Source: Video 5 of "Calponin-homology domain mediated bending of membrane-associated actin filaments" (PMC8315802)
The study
The authors attach actin-binding protein fragments to artificial supported lipid bilayers on glass and film fluorescent actin filaments on them by TIRF microscopy, which shows only what is close to the membrane. The fragment here is His6-Rng2(1-189), the N-terminal part of the fission yeast IQGAP protein Rng2, including its calponin-homology domain. It is held on nickel-chelating lipids and can move within the bilayer.

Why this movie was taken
In other experiments, ready-made filaments landed on the membrane. Here filaments are polymerised at the membrane by tethered fission yeast formin (His6-Cdc12 FH1-FH2) from profilin-actin with ATP, with the Rng2 fragment on the same bilayer. There are no cells. Grey/white is actin, 20% labelled with Alexa488; formin and the Rng2 fragment are not labelled. Three example sequences are side by side, each with its own clock (0 to 25 sec); the panels carry no condition labels. Scale bar 1 µm. The frame interval is not stated.

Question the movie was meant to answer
When actin is polymerised by formin on a membrane carrying this fragment, what shape do the filaments take over time?

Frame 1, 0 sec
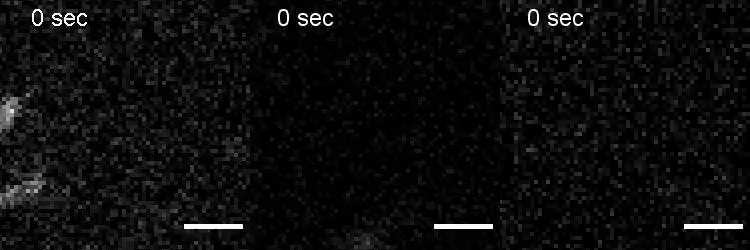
This is a minimal version of the fission yeast division machinery: formin Cdc12 and an actin-binding piece of the IQGAP protein Rng2, both tethered to a fluid lipid bilayer. In cells, Cdc12 nucleates filaments for the cytokinetic ring, and Rng2 helps anchor and organise them at the membrane. Here the FH1 domain should capture profilin-actin and feed it to the barbed end, where the FH2 dimer stays attached as subunits add. The growing filament can then be bound along its side by many Rng2 fragments, which can diffuse in the bilayer. A lone actin filament is stiff, with a persistence length of about 10 µm, so over a micrometre or two it should look nearly straight; marked bending would need something to pay its energetic cost. The test is whether a filament bound to the fragment as it grows takes a different shape.

At the start, the membrane is almost free of filaments. The first example has two short actin segments at its edge, the second only a faint patch at its border, and the third nothing above noise. Formin and Rng2 are unlabelled, so they may already be in place unseen, and filaments too short or too dim could be missed.

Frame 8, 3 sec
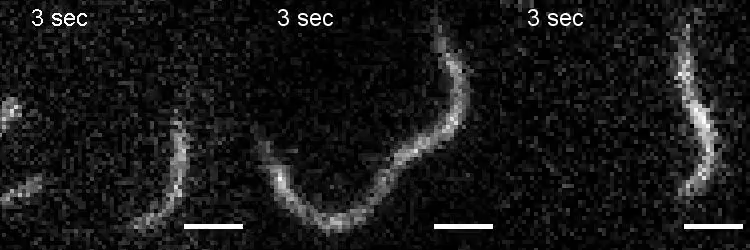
Filaments are now being laid down on the membrane, probably by capture along their length more than by growth during these seconds. In the second example about 6 µm of actin appears within 3 seconds, which would need several hundred subunits per second, far beyond the rates measured for Cdc12. It also spreads both ways from the first contact, whereas formin extends only the barbed end. The faint ends fit stretches still lifting out of the thin TIRF layer. So I would revise my picture of Rng2 binding strictly as each filament grows: much of the polymer probably already existed above the bilayer, and tethered fragments then pulled it down.

Bending comes with this attachment. The new filaments in the first and third examples start nearly straight, then turn into arcs of roughly micrometre radius. Trapped thermal bends could contribute, and the second and third filaments curve both ways, so no consistent direction or closed ring exists yet.

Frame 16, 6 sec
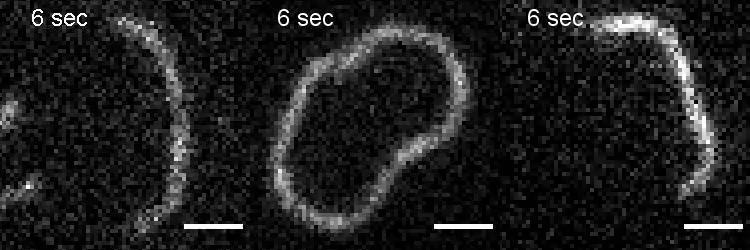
The fragment-bound actin now bends mostly one way along each filament, and the second example closes into a loop. Its two ends settle onto the membrane and curl toward each other until they meet, adding roughly 4 µm in 3 seconds. That is again too fast, and too two-ended, for formin elongation, so capture of existing polymer still fits best. The ends meet slightly offset, suggesting overlap rather than annealing.

The S-shaped stretch laid down earlier keeps its inward bend, so attached segments seem held in place while newly landed ones curve. The first filament has become a C, and the third hooks the same way at both ends, which weakens my earlier view that curvature lacked a direction. A handed bend set by actin polarity is possible, but polarity is not visible here.

Bending a stiff filament into a circle of 1 µm radius costs about 30 kT. Many Rng2 contacts could probably pay that together.

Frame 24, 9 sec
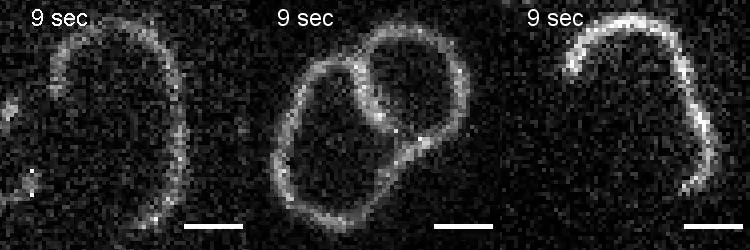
The Rng2-bound filaments keep winding, each now from only one end. Traced toward that landing end, all three turn counterclockwise. In this study's companion sequences, where capping protein marks the barbed end and no formin is used, filaments also turn counterclockwise away from that end. So the landing ends here are probably pointed ends, as expected if tethered formin holds the barbed ends, and the shared turn would fit a chiral contact between the fragment and the polar actin helix. Polarity is unlabelled here, and the second filament landed at both ends, so no end was visibly anchored from the start.

In the second example, one end slips from the overlap into the loop and curls around its upper lobe, nearly completing a smaller ring about 0.9 µm in radius. So the meeting I described was not a stable join. The tip is somewhat brighter, and two strands could run together there.

The first filament's end lands faint and fairly straight, then swings inward as a hook; the third does the same. Up to almost 2 µm appears in 3 seconds, still landing rather than Cdc12 elongation. Older stretches hardly move, suggesting that many bonds hold them while sparsely bound ends can still bend.

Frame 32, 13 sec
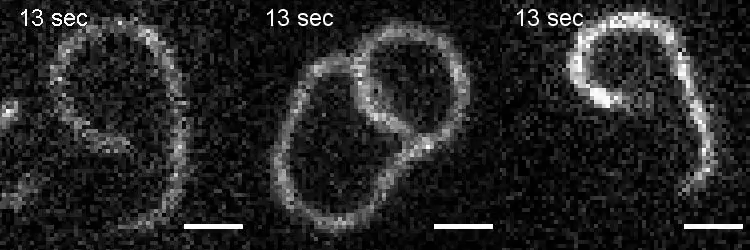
The Rng2-bound filaments keep closing toward rings, again from one end and in the same counterclockwise sense. In the second example, the inner end curls along the lower side of the small loop and by about 11 seconds meets the strand opposite, closing a ring of roughly 0.9 µm radius. It then stays put. Whether the tip stops there or runs on along that strand is unresolved.

The first and third filaments advance almost steadily through these seconds, gaining about 1.7 and 1 µm. Each new stretch turns inward as it lands, giving loops about 0.9 and 0.8 µm in mean radius, the third one flattened. This is slower than the first captures but still over 100 subunits per second, against the 10 to 20 measured for Cdc12 (PMC5614989). The third filament's faint tip is probably still partly above the membrane.

Repeated bending by nearby attached fragments, each adding a small turn, would explain such sustained curvature better than trapped thermal bends, which should turn either way. Three filaments cannot settle it.

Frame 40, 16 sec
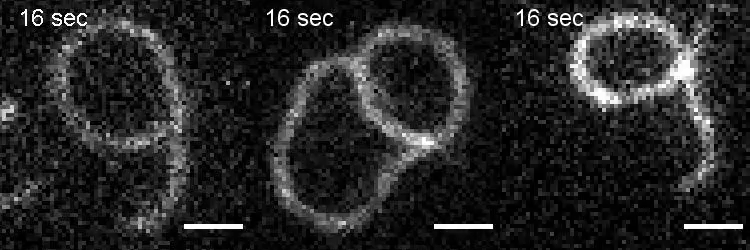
The first and third filaments now close into rings, as their remaining free ends land in the same counterclockwise turn and reach their own shafts by about 14 seconds. Each gains roughly 1 µm in a second or so, again too fast for Cdc12, so Rng2 fragments are probably still pulling down existing polymer. The rings have radii of about 1 and 0.7-0.9 µm and keep their older tails.

Closing is not the end of landing. The third filament's junction brightens strongly just after contact, and a faint strand then emerges outside the ring. Its end has probably crossed over the shaft, with the protruding part only loosely held. The second filament's junction shifts slightly along the opposite strand and brightens, suggesting that its tip is running on there, so my statement that it stayed put was premature.

Overlap of strands explains this brightness; end-to-end joining would not. Whether the fragment also links neighbouring strands cannot be told here.

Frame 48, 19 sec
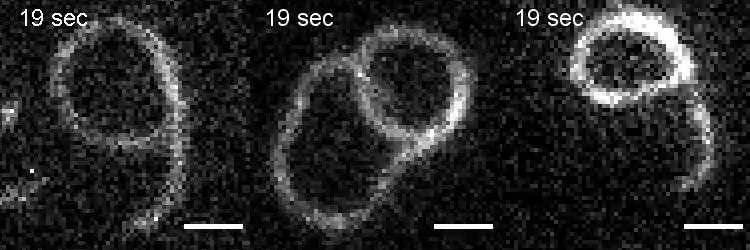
The filaments now wind into a second turn, with each landing end running on past its closure point along its own first turn, still counterclockwise. In all three the doubled, brighter stretch lengthens by roughly 1 to 1.4 µm: up the shaft side of the first ring, along the outer side of the small loop in the second, and over the top of the third. In the first two the actin signal there nearly doubles or more, as expected for a second strand. The advance is about 100 subunits per second or more, so capture of existing polymer still fits better than Cdc12 elongation.

The third filament's strand outside the ring turns out not to be a lasting crossing: within about 2 seconds it is drawn against the ring and merges with it. The ring sizes barely change, so the second turn takes up nearly the same curvature as the first.

Fragments bending each strand in the same sense could explain this, but so could lateral linking to the strand already there. His-tagged Rng2 calponin-homology fragment has been reported to bundle actin, whereas the untagged one does so poorly (PMC9610768); the fragment here is His-tagged, but its tag is meant to hold the membrane. The strands are too close to resolve.

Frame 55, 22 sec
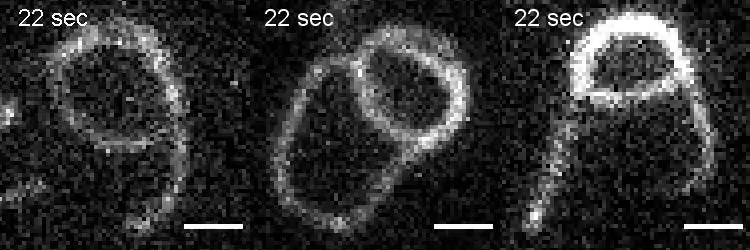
The second turn keeps winding counterclockwise, carrying the doubled actin about 1.5 µm farther around each ring. The first filament now thickens over the top of its ring, and the third brightens down its far side.

In the second example the new turn peels away from the first at the top of the small loop and lands inside it as a nearly straight chord over 1 µm long, where the first turn curves with a radius near 0.8 µm. The new strand therefore follows the ring only where it lies against the older strand. Fragments on the membrane have not bent it by themselves here, so guidance by the older strand, perhaps through lateral links, remains a real possibility for the second turn. It could also be held taut between its attached part and its tip.

The third filament shows another unbent state: a nearly straight strand about 2 µm long appears within half a second, leaving the ring along the tangent where the second turn was heading. That is far too fast for Cdc12, so it is most likely the free end dropping onto the bilayer. A separate filament is possible. Its far tip is bright and its stretch near the ring faint, suggesting uneven attachment. Its straightness suggests that landing precedes bending.

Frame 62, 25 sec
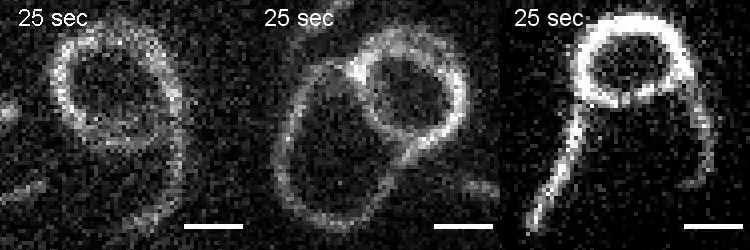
The Rng2-bound filaments have now wound roughly 60 to 80% of a second turn. In the first example, the doubled actin extends about 1.5 µm counterclockwise down the far side of the ring and into the start of its base. In the second, actin brightens where the inner turn meets the junction of the two loops, so its tip may be arriving there, while the chord it forms bows only slightly. Other filaments begin to land beside that example's loops.

In the third, the straight strand brightens and becomes continuous toward the ring, as expected if more of it is drawn onto the membrane. Yet after 3 seconds it stays nearly straight, so I was too quick to treat it as a state just before bending: close attachment alone is evidently not enough here. The doubled actin stops advancing just where the strand leaves the ring, and the base beyond does not double. The strand is therefore most likely the same filament's end running off along the tangent instead of finishing the turn, though a separate filament touching there is not excluded. It is no brighter than a freshly landed single filament, which argues against a stiffer bundle. It could have too few productive contacts, perhaps because the ring has taken up nearby fragments.

Overall, the three filaments form rings about 0.7 to 1 µm in radius, wound in one direction, though growth by Cdc12 itself is never resolved.

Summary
Actin filaments reach a bilayer carrying mobile Rng2 fragments and tethered Cdc12. Formin should elongate filaments from profilin-actin, while many Rng2 contacts hold their sides. At 0 sec the membrane is almost bare. By 3 sec micrometres of actin have appeared, and by 6 sec they form arcs and one closed loop. These lengths imply hundreds of subunits per second, against the 10 to 20 measured for Cdc12 (PMC5614989), so the fragments are probably pulling down polymer already made above the membrane, rather than Cdc12 growth being seen directly. From about 9 sec each filament winds from one end, and all three turn counterclockwise. Rings close at about 11 sec in the second example and 14 sec in the first and third. The ends then run on, and by 25 sec some 60 to 80% of a second turn is laid down. Attached stretches barely move, while newly landed ones curve, though two late-landing stretches stay nearly straight. The most likely mechanism for the first turn is many fragments each adding a small bend of the same sense, together paying the cost of curving stiff actin; the second turn may also be guided by the strand already there.

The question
The filaments become arcs, then rings of about 0.7 to 1 µm radius, then rings with much of a second turn, often with an older tail left outside. Arcs show at 6 sec, hooks and the first small closed ring at 13 sec, closed rings with doubling at 19 sec, and longer, brighter second turns at 25 sec. The movie answers the question of shape clearly for these three examples. It answers only partly how the shape arises: formin, Rng2 and filament polarity are unlabelled, elongation by Cdc12 is not resolved, and no panel is identified as lacking the fragment. Three chosen sequences cannot show how common rings are.

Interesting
1. All three filaments wind the same way from the landing end. This could mean the fragment reads actin's polarity and helix, with formin holding the barbed end. Companion sequences with marked barbed ends and no formin turn the same way from that end, while one unmarked, formin-free filament winds clockwise toward its landing end, as it could if it landed pointed end first. I am sure of the shared turn, fairly sure that polarity sets it, and less sure that formin anchors these ends. Label formin and one filament end here, and score many rings.

2. An early reverse bend in the second example persists from 6 to 25 sec while later stretches curl. Dense attachment may lock in the shape a stretch has when it lands. I am moderately sure; vary fragment density, or use photobleaching to measure how fast bound fragments exchange.

3. Two late-landing stretches hardly bend: the second example's second turn crosses inside the small loop as a nearly straight chord, and the third example's strand leaves its ring along the tangent. The latter is probably the winding filament's own end, since doubling stops where it departs, and its brightness fits a single filament. Local shortage of free fragments, or tension in the strand, could explain both. I am unsure which. Labelled Rng2 would show its occupancy, and two-colour actin would confirm the strand's origin.

